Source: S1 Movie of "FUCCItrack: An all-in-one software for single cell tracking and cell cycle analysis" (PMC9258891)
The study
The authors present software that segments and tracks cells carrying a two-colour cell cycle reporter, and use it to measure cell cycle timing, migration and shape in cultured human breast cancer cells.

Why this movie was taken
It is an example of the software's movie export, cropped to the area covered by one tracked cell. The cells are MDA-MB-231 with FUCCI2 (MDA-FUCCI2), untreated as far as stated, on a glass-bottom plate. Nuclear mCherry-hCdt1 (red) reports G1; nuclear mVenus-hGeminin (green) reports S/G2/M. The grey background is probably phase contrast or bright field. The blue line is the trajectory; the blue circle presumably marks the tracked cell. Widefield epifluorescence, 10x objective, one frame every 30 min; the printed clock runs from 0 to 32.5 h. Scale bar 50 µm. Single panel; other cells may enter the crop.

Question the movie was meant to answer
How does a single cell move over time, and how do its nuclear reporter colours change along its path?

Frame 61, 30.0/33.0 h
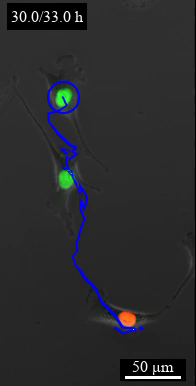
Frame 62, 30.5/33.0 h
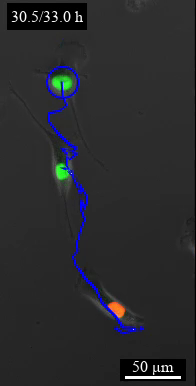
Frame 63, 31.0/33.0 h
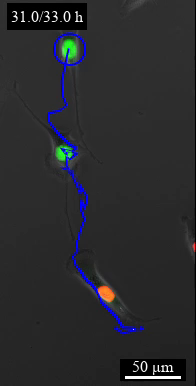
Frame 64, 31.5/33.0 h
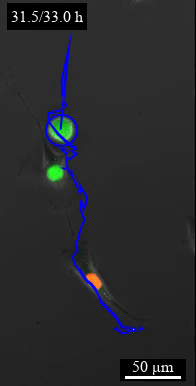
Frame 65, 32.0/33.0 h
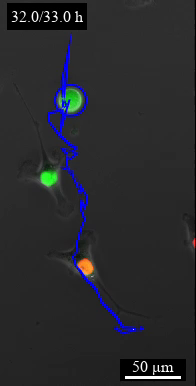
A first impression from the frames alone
Mitotic rounding relocates the cell about 70 µm backwards, straight after its fastest run. Seen: at 31 h the elongated cell has its nucleus far forward and a tail over 100 µm long. At 31.5 h it is a sphere about 70 µm back toward the rear, with both ends gone. Established: mitotic entry dismantles focal adhesions and stiffens the cortex, and rounding cells usually stay roughly in place on retraction fibres. Inference: if front adhesions fail before the rear anchor, stored tail tension would catapult the cell, so the order of adhesion loss would set where the daughters are born. The displacement is unusually large for rounding and undoes the last run.

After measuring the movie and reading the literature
Dividing cancer cell found far back, then returns
In one of seven breast cancer cells seen rounding up to divide (two if an uncertain one is counted), the cell was next seen as a ball about 71 µm back toward its tail, and it then moved about 35 µm forward again as it divided.

The mechanism cannot be tested here: it needs fast imaging with an adhesion marker, and these movies have one frame per 30 min. What can be checked is the movement, and it is real.

One MDA-MB-231 cell, followed through its cycle, makes its largest forward step, about 30 µm, at 30.5 to 31 h, with a thin tail reaching roughly 100 µm behind the nucleus. Half an hour later it is a mitotic sphere about 71 µm back. Fixed specks stay still, no frame is repeated, and neighbouring cells are accounted for. S4 Movie shows the same cell changing from lamella and tail to sphere.

The first account is incomplete. In the next half hour the sphere travels about 28 µm forward, and the dividing cell ends 38 µm behind its 31 h position, near the midpoint between the old front and tail tip. A remnant with a strand lies on the old tail line. The extreme position therefore does not set the birthplace.

Rounding toward the body's own area centroid would have moved the cell slightly forward, so one-sided release, front before rear, is my preferred cause at about 50%. It is inferred. The mean speed of 2.4 µm/min does not require recoil. The sphere also sat about 15 µm off the tail line and reversed, as a loosely tethered ball moved by fluid might; and the cell could have retracted before rounding, as it did more slowly in frames 39-44.

Of seven rounding events scored, one certain case jumped this far. Five moved about 2 to 20 µm, including a long S2 cell, which moved 19.7 µm. The seventh, an S5 bystander, may have moved about 68 µm, but its identity rests on counting green cells in a crowded crop. Large relocation is thus the exception, and elongation alone does not predict it.

The paper displays the event without measuring it: rounding is mentioned only as a reason to drop the last two hours from shape analysis, and Fig 5A and S4 Movie are cell-centred. The nearest paper opened shows Ras-driven contractility severing retraction fibres, with daughters leaving the mother's footprint. MDA-MB-231 carries mutant KRAS (established knowledge). What remains new is a single case of a large rearward move with partial return in a tailed cell: a lead for fast imaging, not evidence for a catapult.

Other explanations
1. Loosely tethered sphere shifted by medium or stage motion (about 25%). For: off-axis position, reversal next frame; a multi-well plate with one field per well may mean stage moves (inference). Against: S5 spheres stay within a few µm per frame; both positions lie within the old cell length. Not tested directly.
2. Interphase front collapse and rearward retraction, then rounding, in the same 30 min (about 20%). For: the cell retracted about 35 µm over 2.5 h in frames 39-44 without rounding. Against: much slower; lamella still broad at frame 63. This would refute the first reader, and the sampling cannot exclude it.
3. Neighbour contact or pulling (under 5%). For: sphere touches the neighbour's process; neighbour nucleus moved 20 px up then back. Against: the sphere leaves it next frame.
4. Track swap, drift or splice (under 2%): against, checks.

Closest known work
PMC7614879 (opened by passages), nearest: MCF10A with Ras-V12; stronger rounding contractility severs retraction fibres, daughters leave the mother's footprint, displacement increases at mitotic exit. Same: contractile rounding plus lost anchoring changes where daughters lie. What is left as new: one case of a rearward jump, with partial return, around mitotic entry in a tailed migrating cell.
Abstracts only, not opened: PMC9106588 and PMC6122981 (CDK1-driven adhesion loss before rounding); PMC4910015 (edge retraction and spindle axis); PMC10104879 (weak, transient mitotic adhesion, fits rival 1); PMC6863396 (interphase rear retraction).

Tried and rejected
Stage drift, repeated frames and identity swap. Using the blue line as evidence: it overshoots by about 13 µm. Rounding to the body-area centroid: predicts about 11 µm forward, not 71 µm back. "Elongated cells relocate far": the long S2 cell moved 19.7 µm. S2 automated speck tracking first locked onto the scale-bar label and was redone on the speck itself, checked by picture; it failed at the last frame only. MCF7 gave no clean rounding event. Six searches found no direct report; the index is limited, so this is not proof of absence.

